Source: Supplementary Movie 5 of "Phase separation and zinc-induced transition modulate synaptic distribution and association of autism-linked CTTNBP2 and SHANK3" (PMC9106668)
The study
CTTNBP2 is a neuron-specific protein, linked to autism, that is found at dendritic spines. Much of its C-terminal part is predicted to be intrinsically disordered. The authors study the physical state of the protein in solution, in cell lines and in cultured neurons, and test the effects of zinc and of autism-linked mutations.

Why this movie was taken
It is one of three example recordings (Movies 3-5) of the purified protein alone. There are no cells in the field. Full-length wild-type CTTNBP2 tagged with GFP was made in insect cells, purified, and mixed at 10 µM (the figure legend's value) with 3% polyethylene glycol (PEG), a crowding agent that mimics the crowded interior of a cell. No zinc is mentioned for this recording. Green is GFP, so it shows where the tagged protein is. Single panel, real-time imaging on a Zeiss LSM980 with Airyscan 2. No clock or scale bar is visible in the frames seen; the frame interval and field size are not clearly stated. The related figure shows stills at 400 s intervals.

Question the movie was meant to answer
How is the purified protein distributed in a crowded solution, and does this change over time?

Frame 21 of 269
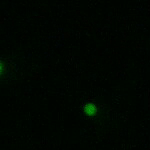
CTTNBP2 has already separated into dense, compact bodies within an otherwise protein-poor solution: GFP-CTTNBP2 is concentrated in one round body and in a second cut off by the edge of the field, while the fluid between them gives almost no signal at this display setting. The system is just this purified protein, buffer and PEG, so no cytoskeleton, membrane or partner protein is needed to gather it.

In neurons, CTTNBP2 is known to bind cortactin and to help maintain dendritic spines. Its N-terminal coiled-coil region can self-associate, and its long disordered C-terminal part could add many weak, transient contacts. PEG takes up volume and favours such contacts, probably pushing 10 µM protein past the concentration at which it stays mixed. Crowding could also exaggerate condensation compared with a real spine.

The complete body has a nearly circular outline and fairly even GFP signal, as expected if surface tension rounds a fluid droplet, and unlike a branched, irregular aggregate. One still cannot prove fluidity, because a gel that set after rounding would look the same. The recording can test this: liquid bodies that touch should fuse and relax into one sphere, whereas solid ones should stick and keep their outlines.

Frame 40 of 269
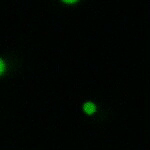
Already condensed CTTNBP2 bodies are now moving through the protein-poor solution, and none of them has met another yet. A third body enters abruptly at the field's edge at frame 36, already dense. It therefore probably formed elsewhere and drifted or settled into the imaged plane, because local nucleation would be expected to start small and grow. The body cut off at the other edge gradually shows more of itself, while the complete body shifts slightly the opposite way, so drift of the whole field cannot explain both. Settling, diffusion or growth of the cut-off body could.

The complete body stays round but widens by about 5% while its GFP signal rises by roughly 15%. It may be taking up some protein, since the solution still carries a faint signal, only a few percent of the condensate's; settling deeper into focus would look the same. The visible parts of both cut-off bodies are wider than the complete body, so CTTNBP2 condensates vary in size. Without contact, fluidity remains untested.

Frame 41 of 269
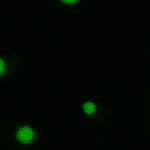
A fourth CTTNBP2 condensate joins the imaged plane already fully formed: the solution near the field's lower corner is empty in one frame and holds a complete round body in the next. This body is about a third wider than the first complete one, so roughly twice its volume or more if both are spheres. Growing it on the spot would mean gathering all that protein within one frame interval, from solution that looks depleted, with no small precursor and no shrinkage of its neighbours. It most likely condensed elsewhere in the sample and settled in from above, since protein-dense bodies tend to sink. Its appearance well inside the field supports the earlier reading of the third body as an arrival, although fast sideways flow between frames is not excluded.

The other bodies barely move, as if they are resting on the glass, though this is a guess. The newcomer touches none of them, so fusion is still untested.

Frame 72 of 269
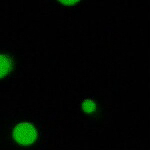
The newcomer CTTNBP2 condensate widens steadily while staying round and in place: its cross-section grows by about 40% in diameter, quickly at first and then more slowly. The cut-off body beside it widens even more, its visible chord by roughly half, whereas the small complete one widens by less than a tenth. No condensate visibly merges with another, so an in-plane fusion does not explain the widening.

Meanwhile the faint GFP signal between the bodies, a few percent of theirs, fades to background by about frame 56. Either the last dissolved protein is being drawn into condensates, or a cloud of unfocused droplets above the plane has settled out.

Probably the recently landed body is settling further into the imaged plane, or wetting the glass and flattening. Its sharpening edge suits settling, and the slowing suits either. Spreading would require a fluid interior, but a rigid sphere sinking through the plane would look much the same. Growth from dissolved protein is also possible, but the widening continues after the solution signal has gone, and the small body gains little. A slow focus shift could contribute.

The earlier twofold volume estimate now looks unsafe, because it treated one optical section as the droplet's full width. Fluidity remains untested.

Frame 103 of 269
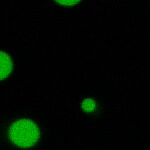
The newcomer CTTNBP2 condensate keeps widening without a real pause, and its section ends about a quarter wider while staying smooth and nearly round. Only at frame 77 does it step back slightly, together with the small body and one cut-off body, so that step comes from focus or recording and not from the condensate. The two cut-off bodies also show wider sections, and the small complete one widens by about 4%.

The newcomer's area now increases faster per frame than before. This does not suit one rigid sphere gradually coming to rest. A rising imaged plane could still explain why large bodies widen more than a small one cut near its middle, but a sphere's section should grow ever more slowly as a steadily moving plane nears its equator, so the shift would have to speed up. Real growth, by wetting or by absorbing droplets from above, therefore remains possible. Faint signal beside the small body probably comes from a neighbour out of plane. Ripening, where large droplets feed on small ones, finds no support, because the small body does not shrink. With no contact visible, fluidity is still untested.

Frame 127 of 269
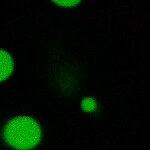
A further CTTNBP2 condensate is probably approaching the imaged plane, drifting sideways as it sinks. A faint haze first appears at frame 125 beside a cut-off body, then travels toward the small body, covering about two of that body's diameters in two frames and brightening several-fold as it goes. Its blurred outline, movement and sudden onset suit dense protein lying out of focus better than a new condensate nucleating on the spot. The haze is drawn out back along its path, which suits one moving droplet, though a second droplet is not excluded.

The large newcomer keeps widening, by roughly a fifth, but unevenly: its side facing the near field edge advances about four times as far as the opposite side, leaving a slightly oval section. A plane rising through a rigid sphere should give concentric circles, so a focus shift alone looks incomplete. Uneven wetting of the glass, or absorption of an unseen droplet on that side, could add this asymmetry, and either would imply fluidity; slight rolling or drift is also possible. The other bodies widen modestly, so a focus shift may still contribute. No in-plane contact occurs.

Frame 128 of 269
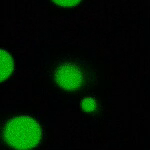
The droplet suspected above the plane has now landed in it: a CTTNBP2 condensate appears within one frame where the haze had just arrived, its centre shifted only slightly. Because the haze travelled here before sharpening, a preformed droplet drifting and settling fits far better than nucleation on the spot, and the fourth condensate may have arrived the same way. The neighbours keep their positions and sizes, so a focus jump cannot explain the arrival.

The section is already slightly oval and about three-quarters wider than the small body's, and its GFP signal is already as strong as in the older bodies. With no clipping visible in the recording, that fits a dense phase with a similar protein concentration whatever the droplet size. Its soft rim, especially on the side away from the small body, suggests the droplet has not come fully to rest or is cut near a curved surface. Faint signal beside it may be a second droplet still out of plane.

A gap slightly narrower than the small body separates the two, so no contact has occurred and fluidity remains untested.

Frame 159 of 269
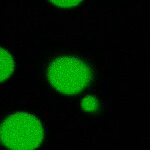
The recently landed CTTNBP2 condensate now changes far more than its neighbours: its section widens quickly at first, then steadily, ending about 60% wider along its long axis and 50-55% along its short one. The slightly oval outline it arrived with therefore persists, and its edge now occupies the place where the faint neighbouring signal lay. That signal may have been a second droplet merging with it just out of plane, or simply the shoulder of the same droplet. Merging would suggest a viscous liquid still relaxing, since surface tension should round a fluid body, but two overlapping solid bodies are not ruled out.

The large older condensate widens by roughly 15-20% and the small one by about 10%, so wetting, a focus shift or growth may act on all of them. The small body has now widened in every interval, so some uptake from solution or slow settling is possible, and it gives no sign of feeding larger neighbours by ripening.

The gap between the small and oval bodies shrinks by about 40%, mainly because the larger one expands. They remain separate, so a direct fusion test is still lacking.

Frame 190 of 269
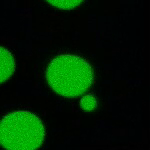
The recently landed CTTNBP2 condensate keeps widening, but far more slowly than before, and becomes slightly rounder: its short axis grows by about 14% and its long axis by about 9%. The soft shoulder on its far side sharpens into a smooth rim. Surface tension slowly rounding a viscous liquid would do this, perhaps after an out-of-plane merger, but so would a tilted or uneven solid body settling into the plane.

The small body almost stops widening while its larger neighbours still gain a few percent. The faint signal at its outer side fades and then drops sharply at frame 185. In that same frame the oval body's rim also draws in slightly, while a cut-off body's rim brightens, so a small jump in focus or recording explains the drop at least as well as protein merging with the small body or moving away.

The gap between these two bodies shrinks to a thin strip, through the larger one's expansion and a slight inward shift of the small one. The strip still carries less than half the bodies' signal, much of it probably blur, and neither outline deforms, so fusion has not visibly begun and fluidity remains untested.

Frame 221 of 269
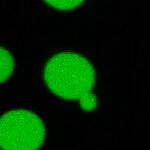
The growing CTTNBP2 condensate has now met its small neighbour, and a dense bridge joins them, giving the first visible sign of in-plane fusion. The protein-poor gap fills gradually: its GFP signal passes half that of the bodies at about frame 195, reaches nearly 90% by frame 211, and is almost level with them by frame 221. Over the same frames the bridge broadens into a neck about 85% as wide as the small body. The neck is wider than the overlap of two unchanged circles would give, which suggests protein flowing into the notch, driven by surface tension. Blur and overlap at different depths could still mimic this.

The small body keeps a round outer end and most of its size, so the pair has not relaxed into one shape. The dense phase may therefore be viscous, or partly gelled.

The large section widens by about a tenth, starting before the bridge forms and gaining more area than the small body's whole section, so absorbing that body cannot explain it. One cut-off body does not widen, which weakens a uniform focus shift; spreading on the glass or further settling remains plausible.

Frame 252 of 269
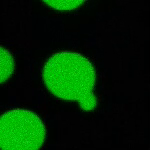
The two joined CTTNBP2 condensates continue to merge, but very slowly. The neck of dense protein thickens by about a tenth, becoming almost as wide as the small body, and the notches beside it become shallower and smoother. Surface tension probably draws protein into these sharply curved notches, as expected for a viscous liquid, and the GFP signal runs through the junction without a visible boundary.

The small body's outer end hardly moves, so it is not yet being drawn into its neighbour. Early coalescence can widen a neck before the bodies move closer, but adhesion to the glass or partial gelling could also hold the small body in place.

The large section's edges away from the junction advance by 3-5%. One cut-off body also widens while the other does not and the small body keeps its width, so a uniform focus shift is unlikely to explain the thicker neck. Settling or spreading of the large body toward its neighbour could still explain part of it. The evidence favours slow fusion, but rounding into one body has not occurred.

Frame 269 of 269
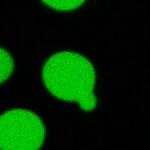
The joined CTTNBP2 condensates end the recording only partly fused, though the neck is still filling in. It thickens by a further 5-7% and is now about as wide as the small body, so no waist narrower than that body remains: it has become a blunt bump with concave shoulders on the large condensate. Its rounded outer end has not retreated, more than 70 frames after the bridge passed half the bodies' signal. The large section gains only a percent or two, while the cut-off bodies hardly change.

The protein therefore stays in dense bodies that arrive, meet and slowly join, with little signal between them. The continuing loss of the waist favours a very viscous liquid over rigid particles stuck together, but incomplete rounding leaves partial gelling or adhesion to the glass possible; condensates commonly adhere to untreated microscope slides (PMC10586374). Without a clear frame interval, viscosity cannot be estimated. Bleaching part of a condensate and watching GFP-CTTNBP2 signal recover would test internal mobility more directly. Whether the protein behaves this way in spines cannot be judged from PEG-crowded solution alone.

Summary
Purified CTTNBP2 separates, without any partner protein, into dense bodies and a protein-poor solution. Its coiled coil, known to mediate homo-oligomerization (PMC7654188), and its disordered C-terminal part probably supply the contacts, and PEG favours them. Because the frame interval is not stated, times are frame numbers.

A dense round body is present as soon as signal appears (frame 4), so initial separation was not seen. Others enter the field edge at frames 20 and 36, and complete bodies appear abruptly at frames 41 and 128. Before the last arrival a haze drifts sideways and brightens from frame 125, so that body probably condensed elsewhere and settled in. Faint signal between the bodies fades to background by about frame 56, either because dissolved protein is used up or because unfocused droplets settle. Sections widen over many frames, from settling, spreading on glass, growth or a focus shift.

The body that landed at frame 128 widened until only a thin gap separated it from its small neighbour at frame 190. The gap passed half the bodies' signal by about frame 195 and was nearly filled by frame 211. The neck then thickened until, at frame 269, it was as wide as the small body. That body still kept its round end, so the pair was only partly fused.

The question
CTTNBP2 is unevenly distributed in the crowded solution: it gathers into smooth, mostly round bodies (no scale bar) with little signal between them. The distribution also changes, through arrivals, fading of the early solution signal, widening sections, and a junction forming from about frame 195.

The movie only partly answers whether the bodies are liquid. The smooth, thickening neck favours slow fusion of a viscous fluid, but no pair rounded into one body. The two companion recordings also show bodies joining through smooth necks without rounding up by their ends. Partial gelling, adhesion to glass and a changing focal plane remain possible. With no sample lacking PEG here, the need for crowding is untested.

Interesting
First, coalescence is slow and incomplete. The neck fills within tens of frames, yet the small body's outer end persists more than 70 frames after bridging, although its stronger curvature should raise its internal pressure and drive it into the larger one. High viscosity, gelling or glass adhesion could cause this. Timed fusions on passivated glass, and photobleaching of young and old condensates, would separate these.

Second, large sections widen far more than the small one, and the body at frame 128 nearly doubles its width by frame 269, while one cut-off body stops widening from about frame 150. A uniform focus shift cannot explain both. Wetting would, and condensates are known to spread on common slides (PMC10586374), but I have only moderate confidence because bodies sinking by different amounts look similar. Timed z-stacks would show whether volume rises or height falls.

Third, GFP signal inside every condensate rises by roughly 10-20% between frames 159 and 269, with no rise in the background and no sign of bleaching; the companion recordings also brighten. The earlier, larger rise in the small body may partly be focus. The dense phase may be compacting with age, but focus or detector changes could explain it, so my confidence is low. Calibrated volume imaging with a fluorescence standard would test this.

